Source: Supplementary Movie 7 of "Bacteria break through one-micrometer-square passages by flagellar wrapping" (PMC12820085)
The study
The authors ask how bacteria behave in spaces about as wide as a cell, like the narrow gut passage that symbionts must cross in the bean bug Riptortus pedestris. They built a silicone (PDMS) microfluidic device, "Q-1D", with straight parallel open channels about 1 µm wide and deep, and compared 13 species of Burkholderia sensu lato and allied groups in it.

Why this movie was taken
It shows one of the compared species, Pandoraea norimbergensis, which has a single polar flagellum. A drop of cells in growth medium thickened with 0.4–0.5% methylcellulose was covered with the device, trapping cells at random positions in the channels; they were filmed within 20 min. Phase contrast, 20× objective, no fluorescent label, so flagella are not seen. Single panel; the horizontal stripes are the channel pattern. Field 300 × 300 µm. The printed clock runs from 0.0 to 24.8 s, about 0.2 s per frame. The species name is printed at lower left.

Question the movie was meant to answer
How, if at all, do cells of this species move when confined in the channels?

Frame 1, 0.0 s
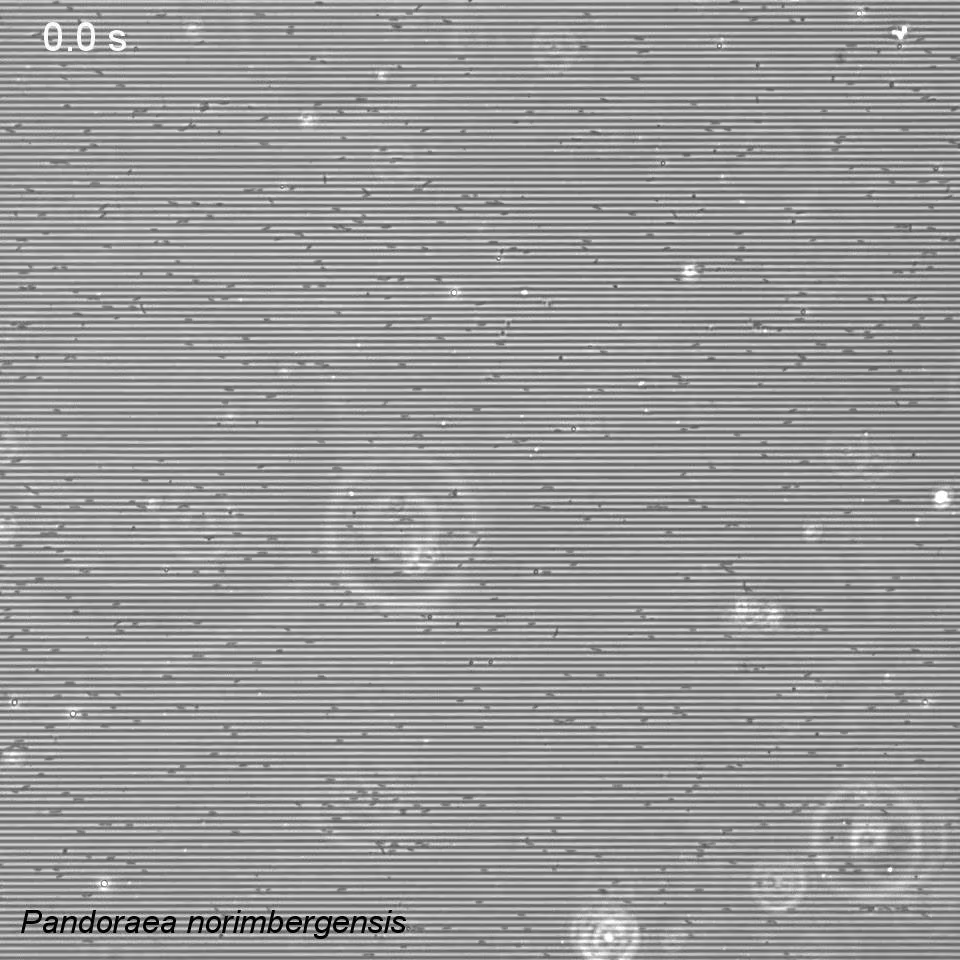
The system is a population of *Pandoraea norimbergensis*, short rod-shaped bacteria that each swim with one flagellum at one pole. In polar-flagellated bacteria generally, an ion-driven rotary motor turns a helical filament. Depending on the direction of rotation, the filament pushes or pulls the cell, so a switch can reverse travel without the body turning round. In a channel about one cell wide, the rod has almost no room to turn or to swim sideways. Nearby walls add drag, as does the methylcellulose-thickened medium, and they may also hamper the filament's rotation. The experiment asks whether one polar flagellum can still drive the cell along such a passage, as a gut symbiont would need to do, or whether the cell stalls.

At the start, the cells are scattered singly or in small loose groups across many channels, as expected from random trapping. Most rods, roughly 2–3 µm long, lie along the channel axis, so the walls already set their heading. A minority sit obliquely or across the stripes; these are probably not fully seated in a channel and may be less confined. Phase contrast shows cell bodies only, and a single frame cannot distinguish swimming from stationary cells, so motility must be judged from displacement in later frames.

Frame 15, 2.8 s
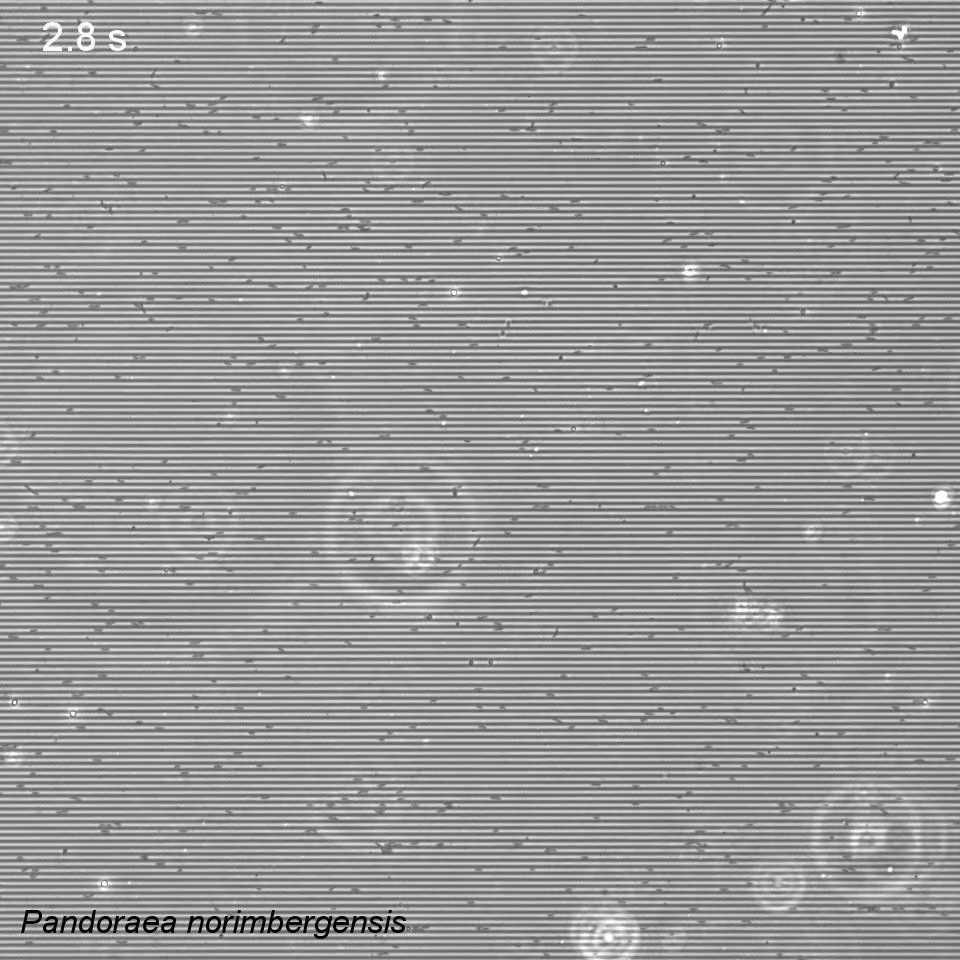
*P. norimbergensis* cells swim back and forth in the channels, so confinement neither stalls them nor fixes their direction. About three quarters of the cells that can be followed through these 2.8 s shift by more than 2 µm, typically at about 5 µm/s, and at least a third of these visibly turn back. One cell near the left edge covers about 19 µm, reverses at 2.0 s and retraces its path. The rod stays in line as it turns back, so the propulsion must change sign rather than the body turning round. A switch of the polar motor is the likely cause, though the flagellum is unseen. Movers head both ways in similar numbers, which excludes bulk flow. About a fifth hardly move.

Confinement is also leaky. In the upper left, one of two neighbouring rods swings crosswise at about 0.4 s and, still upright, climbs roughly 14 µm across the stripes, over about seven channels. At that pace it is swimming over the ridges, not diffusing.

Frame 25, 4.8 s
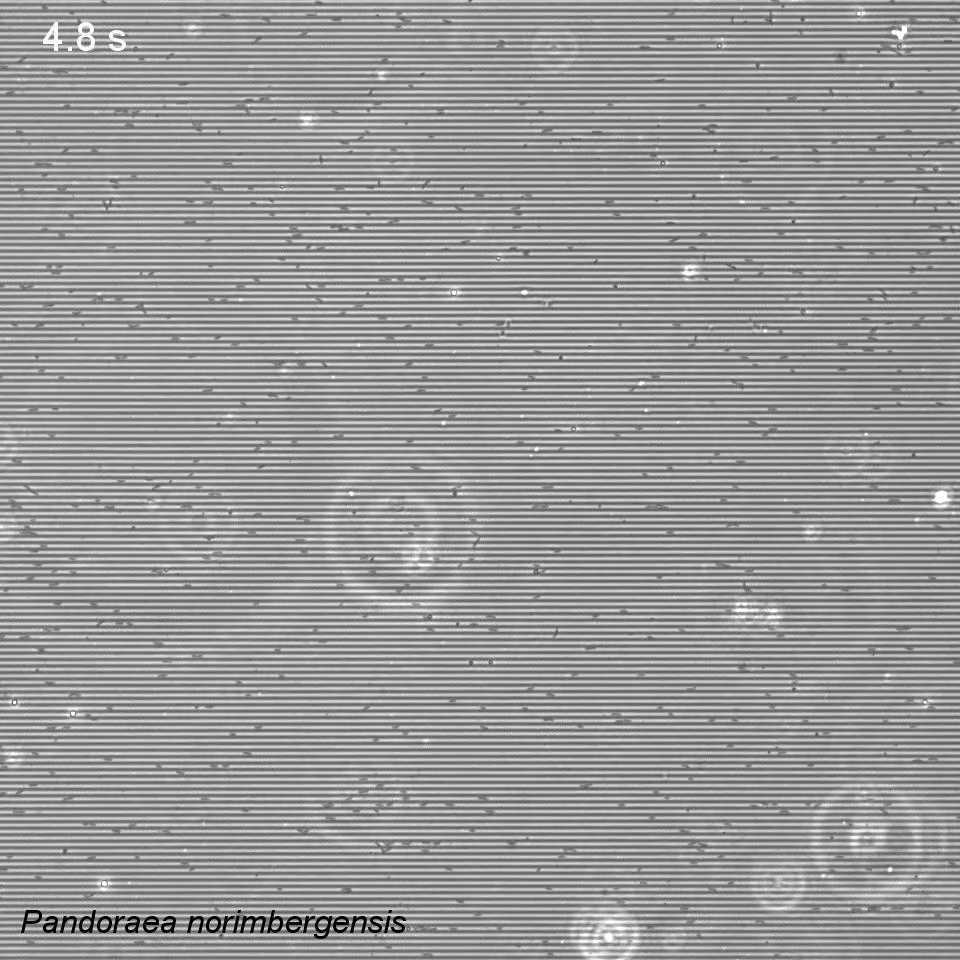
*P. norimbergensis* keeps running and reversing: over these 2 s, more than a hundred of the cells that can be followed turn back along their own channel without turning round. Run-and-reverse swimming is known from another bacterium with a single polar flagellum, *Pseudomonas aeruginosa* (PMC13188907), and it would suit a channel too narrow for a U-turn. Speeds differ widely; one swimmer near the left edge runs back about 30 µm at roughly 15–17 µm/s.

Held cells are not all inert. A long aligned rod near mid-field slides about 7 µm along its channel and returns to its starting place by about 4 s. A pair lying across the channels in the upper left changes from a crooked arrangement to a V at the same site, as if one rod pivots about a contact point, probably by its own motor.

Confinement leaks again. In the upper right, two aligned rods meet at 3.4 s; one tips crosswise and by 4.8 s has moved about 4 µm across the stripes.

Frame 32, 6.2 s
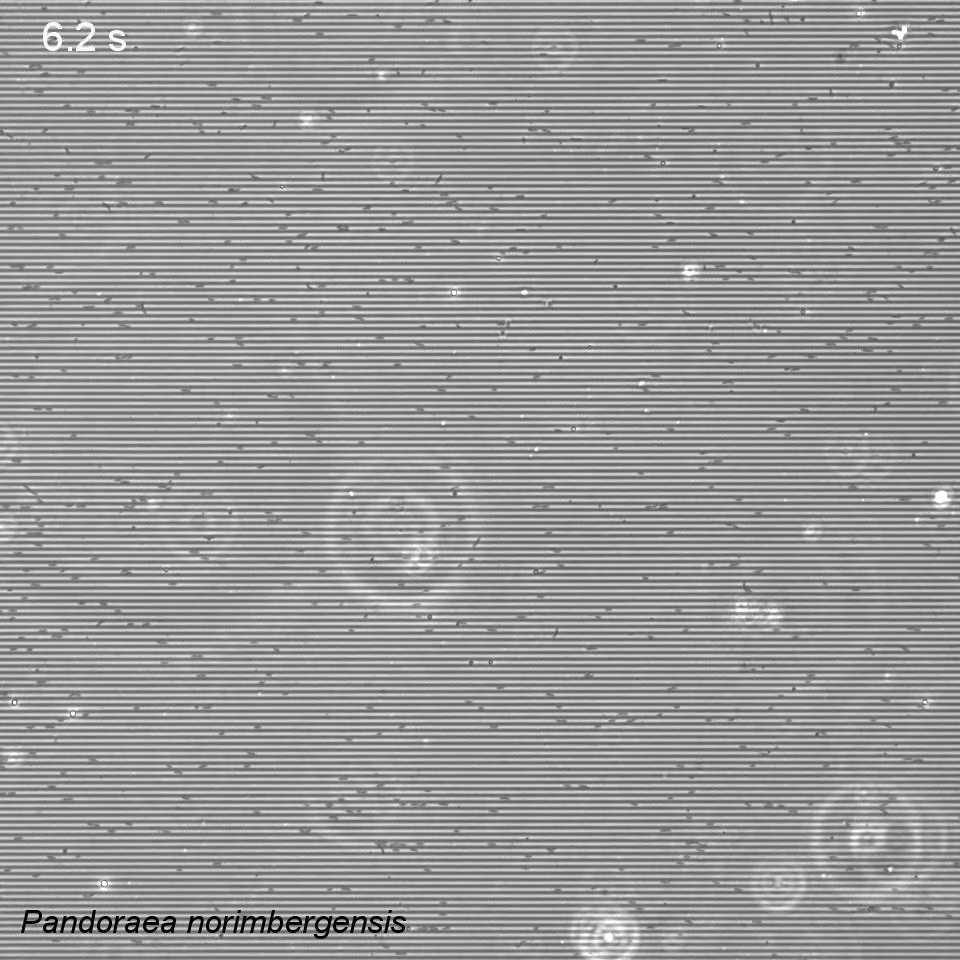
*P. norimbergensis* goes on shuttling along the channels, with equal traffic both ways; individual cells turn back after runs of several micrometres, and the fast swimmer near the left edge reverses again at about 5.6 s. The population is neither stalling nor gathering at one end of the channels.

The V-shaped pair comes apart by a traceable route. One rod swings down from about 5.4 s, lies along a channel by 6.0 s and has begun to slide away by 6.2 s, leaving its partner slanted at the old site. Trapping across the ridges is therefore reversible: a held cell can regain a channel and swim on.

The crosswise rod in the upper right stays upright and moves a further 2–3 µm across the stripes. It is slower than the swimmers lying in channels, perhaps because it scrapes over the ridges, but its steady advance in one direction fits propulsion better than diffusion. This adds to the case for leaky confinement.

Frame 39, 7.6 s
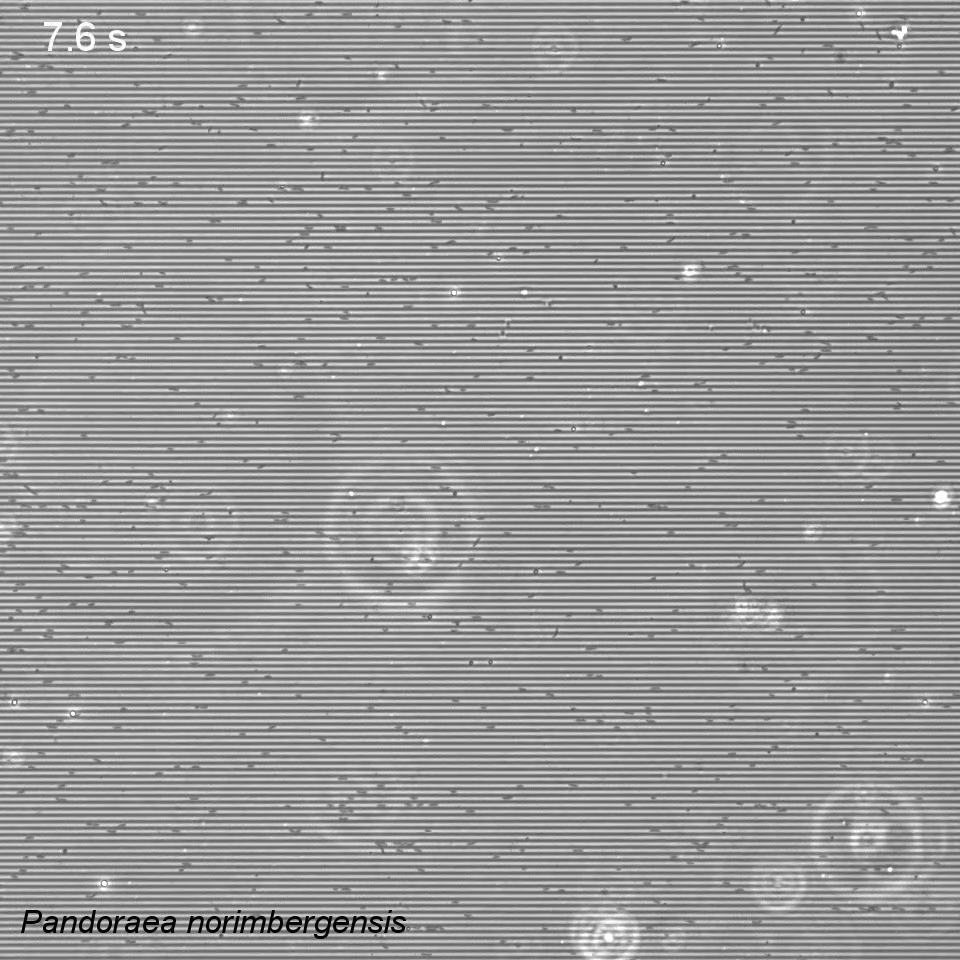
*P. norimbergensis* divides into swimmers, which keep reversing along their channels, and a minority of roughly a fifth that barely moves, including cells well aligned with the walls. Lying along a channel therefore does not guarantee propulsion. Held cells may be stuck to a wall or have an idle motor or a lost flagellum; phase contrast cannot separate these.

The lower file in the left half is not simply stalled. A slanted pair at its end stays put, while the aligned rods beside it change spacing as they approach and back away. Its crowding therefore mixes anchored cells with motile ones. A file farther up the left half likewise contains two slow cells with swimmers moving between and beyond them.

The rod freed from the V in the upper left swims off along its channel by about 7 s, whereas its former partner remains slanted. The crosswise rod in the upper right pauses in its sideways travel.

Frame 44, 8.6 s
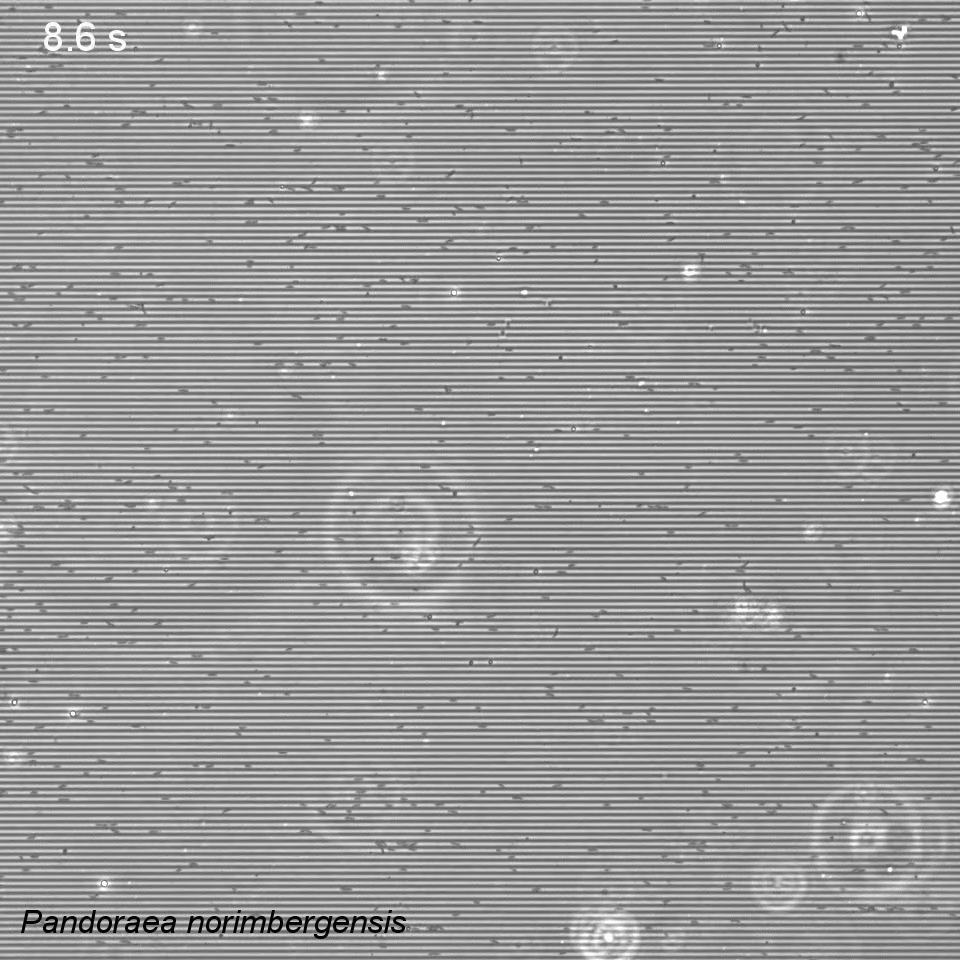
*P. norimbergensis* swimmers crowd where they meet arrested cells. In the upper left, a compact knot of two or three overlapping rods has held its place from the beginning; now a swimmer closes on it from one side while another shuttles on the far side, so a loose file forms around it. Attraction is not needed to explain this: a cell reversing every few seconds will repeatedly meet the same obstacle.

Two held or crosswise cells change state. The slanted rod left by the V drops into line with its channel at about 8.2 s and slides away, so it too was only held for a time. In the upper right, the crosswise rod that had paused now retreats about 3 µm across the stripes, the way it came. A cell lying across the ridges can therefore reverse as well, which fits a polar motor that switches.

Elsewhere, aligned swimmers keep turning back, including the fast one near the left edge at about 8.2 s.

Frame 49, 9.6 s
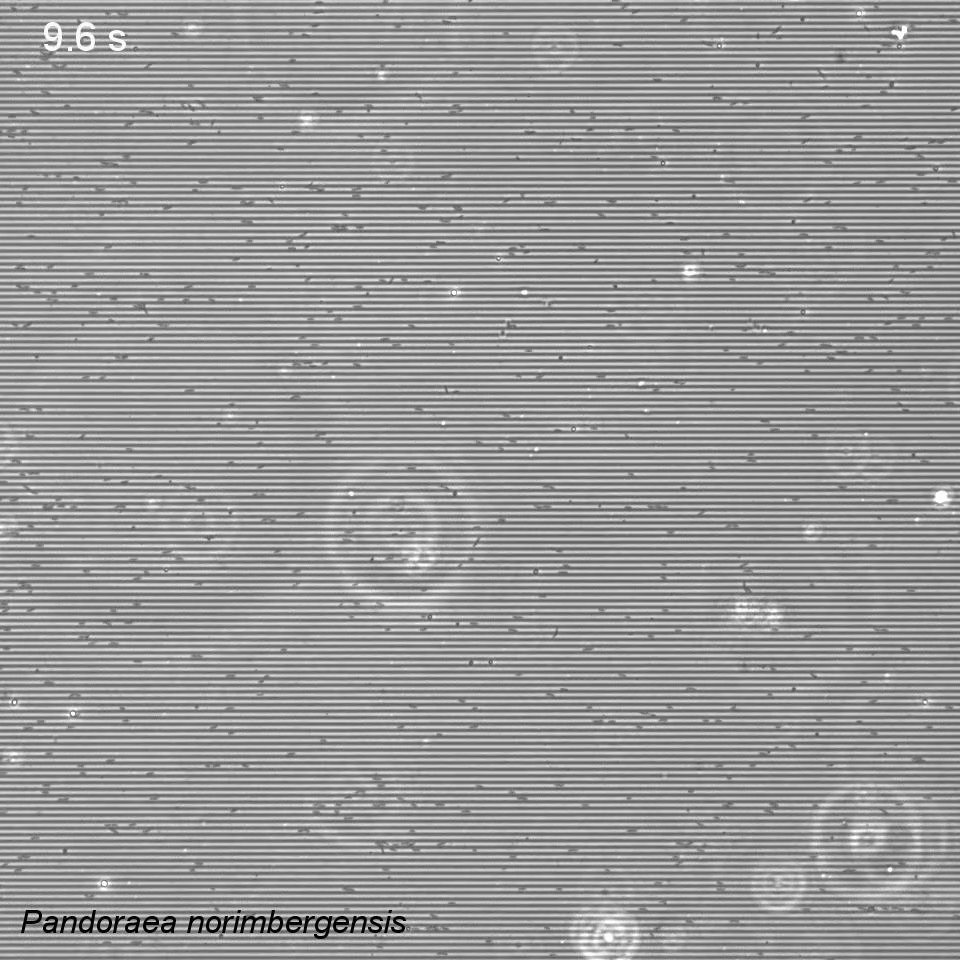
*P. norimbergensis* swimmers bunch and separate because they run both ways along the same lines. In the upper left, the approaching swimmer reaches the arrested knot at about 9 s and stops against it, while the cell on the far side turns back towards open channel at about 9.6 s. One visitor is thus retained and another backs away by reversing.

A second file farther down the left half draws into a nearly continuous line by 9.6 s. It contains two slow cells with faster ones shuttling around them, so the close spacing is a momentary meeting rather than a lasting jam. The slanted pair at the end of the lower file stays fixed while its neighbours shift.

Near the top edge on the right, a small rod stands crosswise and moves about 4 µm across the stripes in this second, keeping that posture. It is probably swimming over the ridges, so some cells leave their channels here too.

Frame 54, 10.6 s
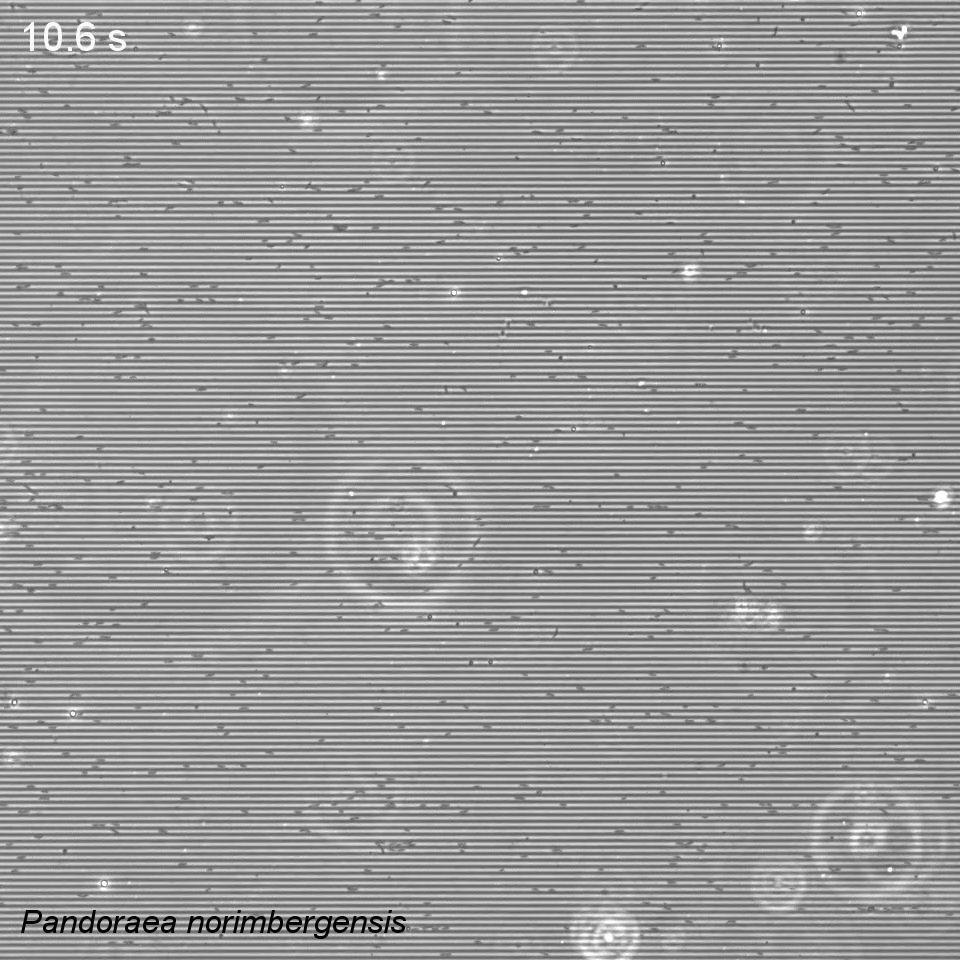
*P. norimbergensis* keeps reversing along the channels while arrested cells act as local obstacles. The upper-left knot holds its place for the whole second and keeps the swimmer that stopped against it; the cell on its far side, which has just turned, now heads away. The fast swimmer near the left edge turns again at about 10 s. Its repeated shuttling over tens of micrometres shows that reversal is not only a response to being blocked, since its path is open.

The line of cells in the left half opens out again as its swimmers separate.

Near the top edge on the right, the small crosswise rod moves another 5 µm across the stripes, passing over two or three more channels. Its upright posture and sustained travel in one direction point to propulsion above the ridges. A gap under the device there would allow it, although phase contrast does not show the depth of the cell.

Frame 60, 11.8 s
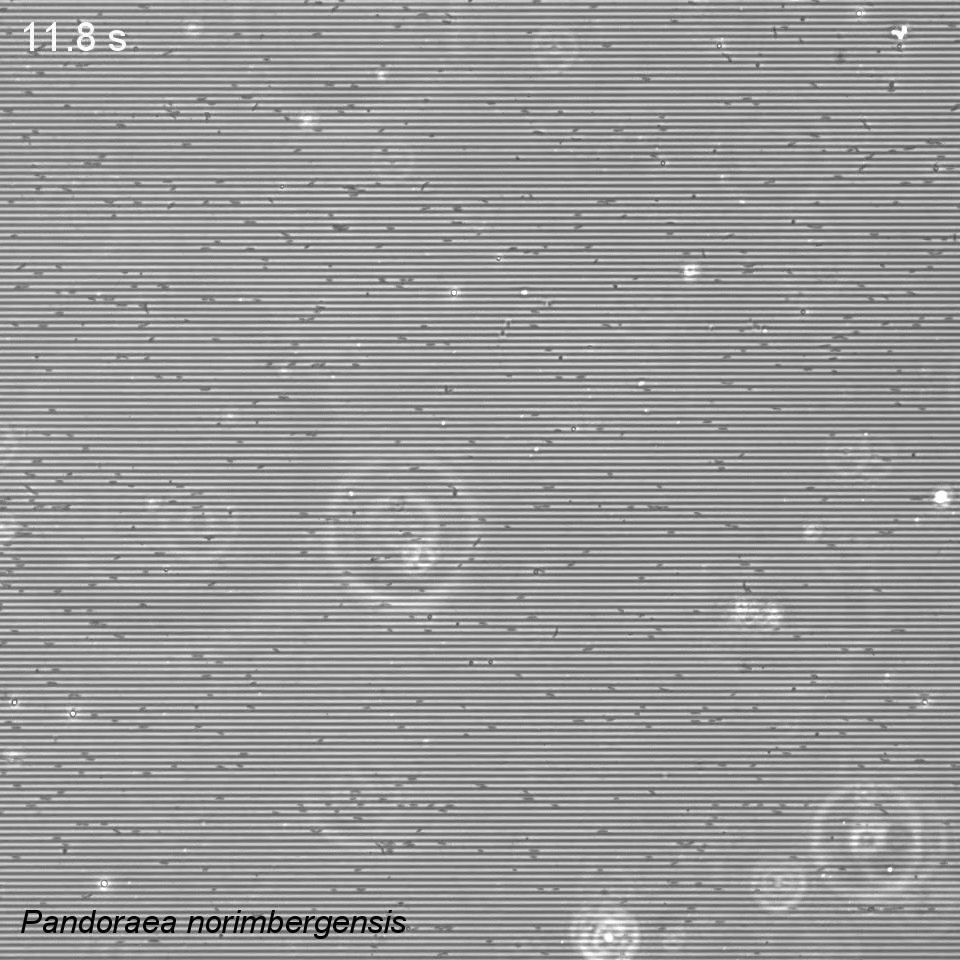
*P. norimbergensis* keeps swimming, and most of its loose groupings turn over within a second or two because their members reverse independently. In the file left of centre, one swimmer runs about 9 µm away from its neighbours, turns at 11.4 s and heads back, while two slow cells stay. A file can therefore persist at one place although its membership and spacing keep changing. Beside the upper-left knot, the shuttling cell also turns back at about 11.4 s.

The small crosswise rod near the top edge on the right goes on across the stripes for another 4 µm or so by 11.4 s. Since 8.6 s it has crossed about six channels, which is direct evidence that the ridges do not seal every cell in.

The knot itself, and the upright rod below centre, hold their places. Adhesion or wedging is likely, since nearby swimmers show that the medium and channel spacing do not by themselves prevent propulsion.

